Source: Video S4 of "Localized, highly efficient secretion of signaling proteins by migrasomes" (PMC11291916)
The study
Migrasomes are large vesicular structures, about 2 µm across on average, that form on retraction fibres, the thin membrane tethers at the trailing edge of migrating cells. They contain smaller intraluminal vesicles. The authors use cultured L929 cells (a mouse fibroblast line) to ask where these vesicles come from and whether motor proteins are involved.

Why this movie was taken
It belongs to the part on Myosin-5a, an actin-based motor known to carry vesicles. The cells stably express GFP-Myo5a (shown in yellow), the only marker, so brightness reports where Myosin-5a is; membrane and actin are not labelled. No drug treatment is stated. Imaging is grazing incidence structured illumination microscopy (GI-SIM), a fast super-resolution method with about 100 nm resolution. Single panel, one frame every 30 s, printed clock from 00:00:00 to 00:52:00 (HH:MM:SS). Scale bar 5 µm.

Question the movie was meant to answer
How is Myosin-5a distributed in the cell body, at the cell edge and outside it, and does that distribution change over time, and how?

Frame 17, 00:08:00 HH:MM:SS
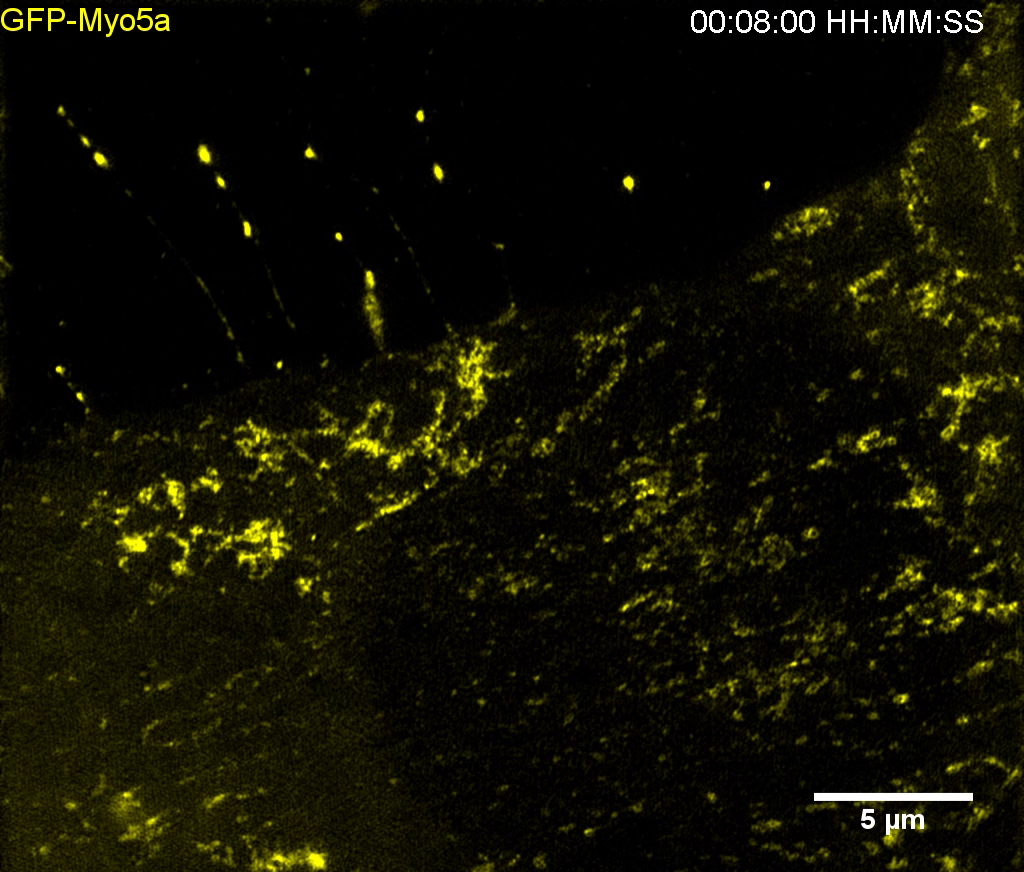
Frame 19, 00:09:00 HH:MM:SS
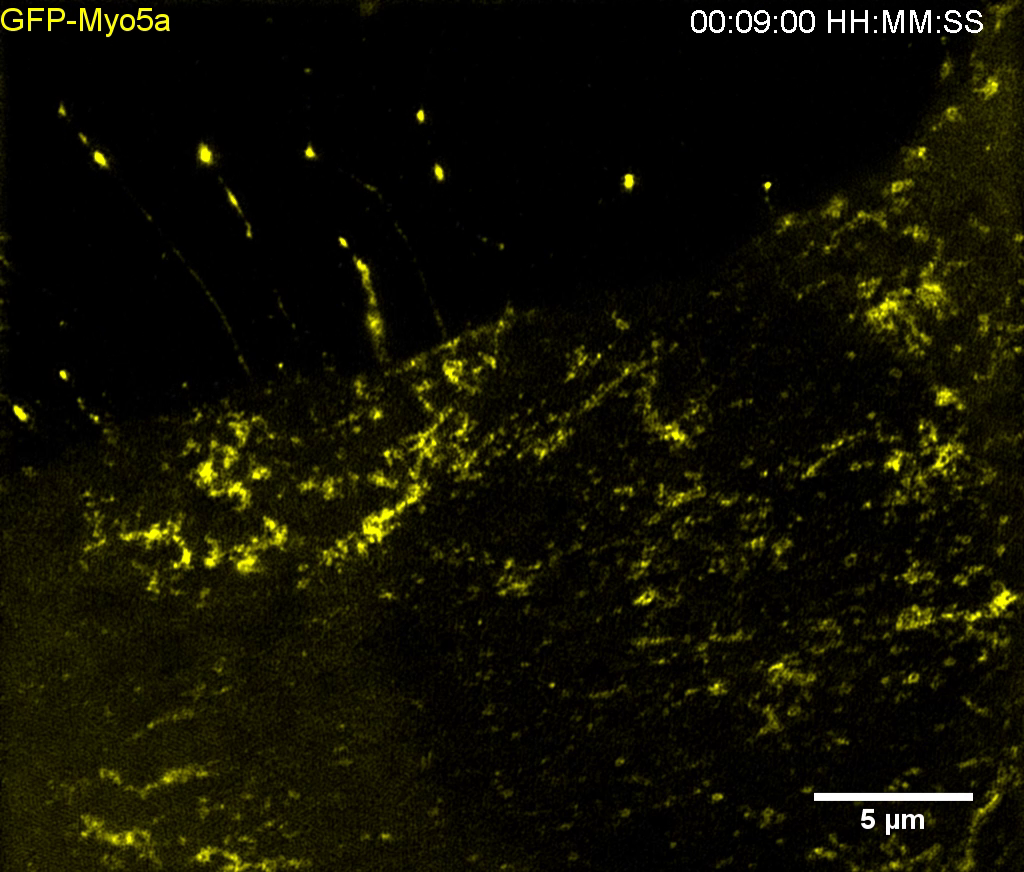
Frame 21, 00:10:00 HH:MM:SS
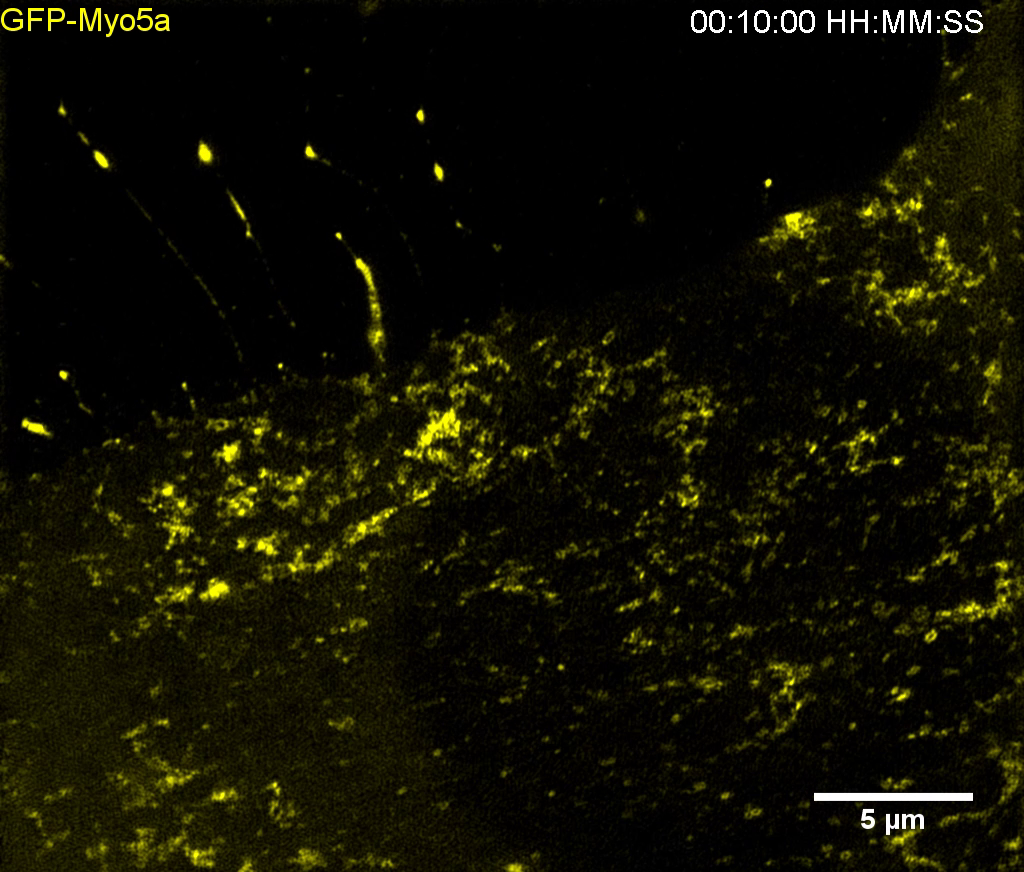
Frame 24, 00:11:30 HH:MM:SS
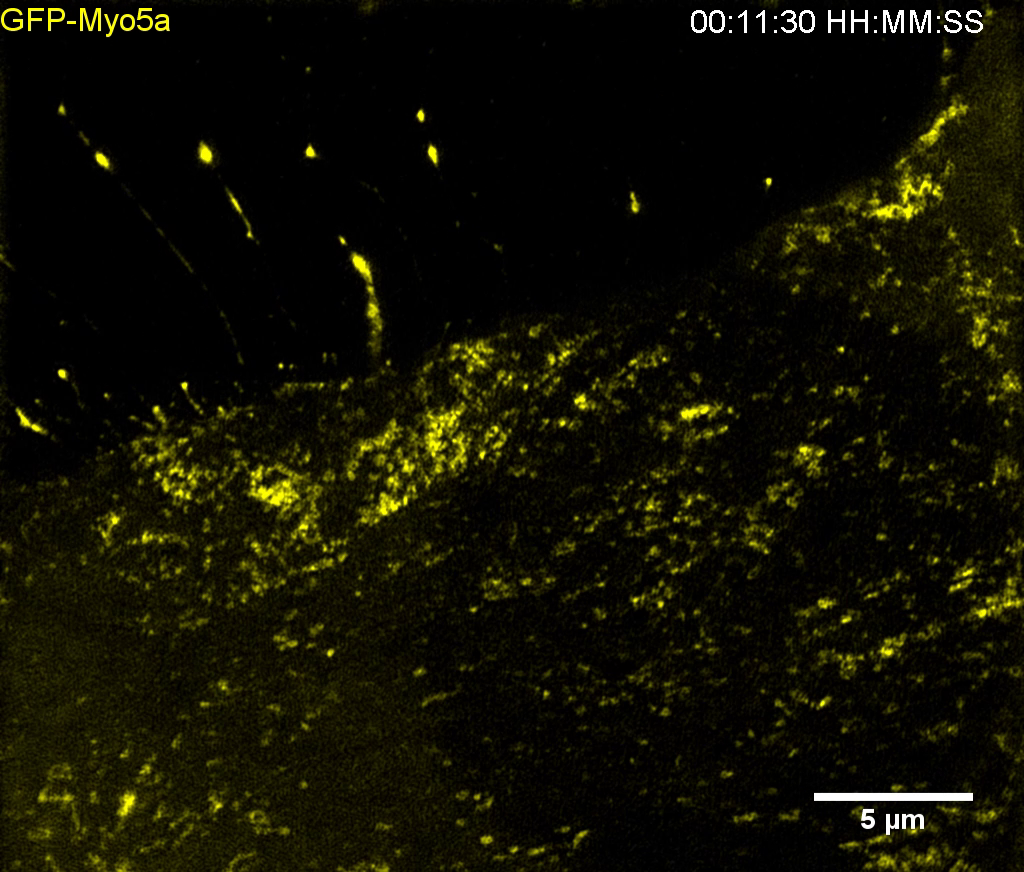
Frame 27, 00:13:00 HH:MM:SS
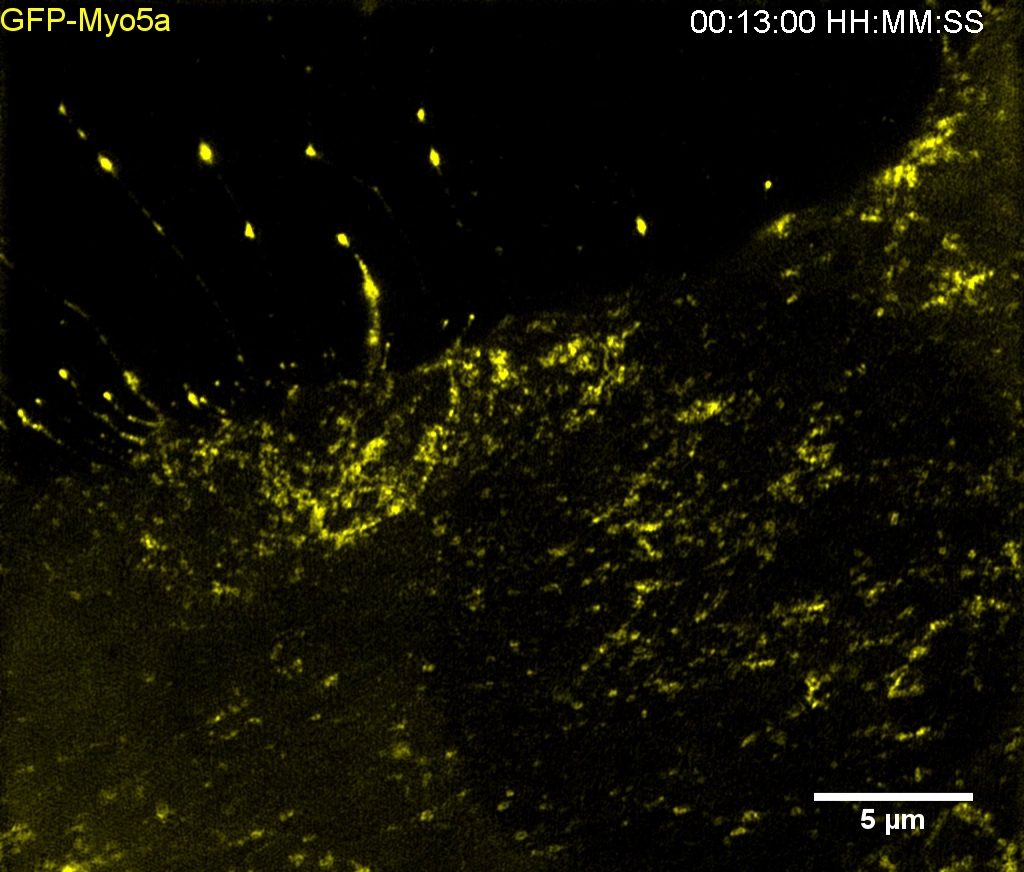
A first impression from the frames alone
A dense submarginal Myosin-5a pool shifts along the edge and seems to lie beneath each sector before that sector retracts and grows its stalked foci. Frames: the dense patch lies beneath the left and left-middle margin at 8:00-13:00. It is beside the middle roots at 17:30-24:30 and thins there by about 37:00. Comb-like stalked foci become abundant in the left-middle sector at about 16:30-24:30 and farther along at about 25:00-37:00, so the pool appears to lead by several minutes. The notes describe these clusters as transient but do not link their successive places to the order of retraction. Inference: a moving vesicle reservoir could stock each sector before it is left behind, or pool and retraction could both follow a travelling change in actin or contractility. Displacement by the moving nucleus could also shift the pool.

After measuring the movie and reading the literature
Motor protein zone empties as trailing edge retracts
In one mouse cell, a dense Myosin-5a zone just inside the left part of the trailing edge empties progressively from left to right as retraction spreads the same way, but which comes first depends on how retraction is timed, no bodily movement of the zone was detected, and the pattern fails along the rest of the edge.

The tests this claim needs cannot be run here: a lag measured along the edge in many cells, and photoconversion showing that motors in the zone enter the neighbouring foci. What follows is one cell and one retraction wave, with a weak check in one other movie.

The cell holds a dense Myosin-5a zone just inside its trailing margin. I straightened the edge and measured signal to 6 µm inside it, retraction, and signal outside. On the left, the zone grows until about 9 min and then empties from left to right; its left boundary goes from 2-5 µm through 14 min to roughly 10-14 µm by 20-26 min. Retraction spreads the same way across the first 14 µm between 8 and 25 min. In the leftmost 8 µm, zone signal falls from 442 to 39 between 9 and 24 min while outside signal rises from 80 to 272.

The claim that the zone leads is weaker. Half the zone is gone before 1 µm of retraction in 7 of 10 bins on the left, but before 0.5 µm in only 2 of 10, and in none of 12 bins farther right. Half-loss and retraction order do not correlate significantly over the 10 left bins (rho 0.43, p=0.21). The lag correlation of about 0.5 at 12-16 min on the left disappears beyond 15 µm. Zone signal does not clearly predict the deposit. The peak comes before 1 µm of retraction in 19 of 22 bins, without a null.

The shift is not a detected journey. The centroid moves 0.27 µm/min but the texture stays put over 1-2 min, while the same images moved artificially are recovered; a stricter version was too noisy to exclude slow movement. Loss on the left far exceeds gain farther along. The nucleus moves a similar distance, earlier, so it may place the zone without timing its loss. At the far right one cluster disperses and another gathers before retraction. Video S3 gives r=0.17 against a limit of 0.13.

The paper reports Myosin-5a clusters forming at the edge, streaming out or being left behind, in Fig. 3e apparently from this cell, and rear polarization in Fig. 5. Only the order along the edge was not found there. I read this as a rear accumulation dispersing alongside retraction (about 50%), with cause and transfer untested.

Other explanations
(1) Nuclear displacement as sole cause, about 15%. For: nuclear left edge 10.3 to 14.6 µm, level correlation with pool centroid 0.75. Against: the nucleus makes most of its move by 12 min and is still at 14-18 min, while the left quartile moves from 9.2 to 10.8 and on to 14.5 at 26 min. The lag test between them was inconclusive. (2) A moving reservoir stocking each sector before release, about 7%. For: r about 0.5 at 12-16 min on the left; pool peak before 1 µm retraction in 19 of 22 bins. Against: no detected translation; no clear pool-deposit relation; early far-right cluster disperses and another gathers shortly before retraction. (3) Coincidence of two trends in one record, about 20%. Observed 0.20 and 0.26 at 8 and 12 min exceed the largest rotated values 0.18 and 0.22, but 4 min does not, deposition does not, and rotated columns are autocorrelated. (4) Thin-layer focus or height change, about 8%: can explain part of the pool loss; steady overall brightness argues against a global change only. No height marker, so not testable.

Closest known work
Nearest: PMC11291916 (source, opened). Same: Myosin-5a accumulates at the rear edge and then streams out or is left behind, including this movie. Left as new: only the position-resolved left-to-right emptying alongside retraction, in one cell. PMC11473597 (opened by passages): restates rear polarization and Myosin-5a transport. PMC10397319 (opened by passages): PIP5K1A, PI(4,5)P2 and Rab35 reach migrasome sites before growth; on fibres, not a submarginal pool. PMC6190647 (opened by passages): actin-myosin II retractions move chromaffin vesicles away from the membrane; different cell, seconds not minutes. PMC7380942 (opened by passages): RhoGTPase waves reach the rear before retraction; no Myosin-5a. PMC2533098 (opened by passages): Myosin-Vb as a peripheral tether; different isoform, no retraction.

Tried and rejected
Pool-peak order against retraction: none at x<15 µm. Half-loss order over all 10 left bins: not significant. Pool amount predicting deposit: not significant. Front-velocity lags (pool, nucleus, retraction): broad, inconclusive. Bodily translation: not detected, moving control recovered; mean-subtracted version noisy. Nucleus as sole cause: timing mismatch. Whole-edge pool-deposition lag: at null. S3 pool-deposition lag: 0.12 and 0.10, at or below the limits computed for speed. S5: too coarse. First combined lag script returned nothing, rerun as checks. Multi-cell lag and photoconversion: cannot be run here.

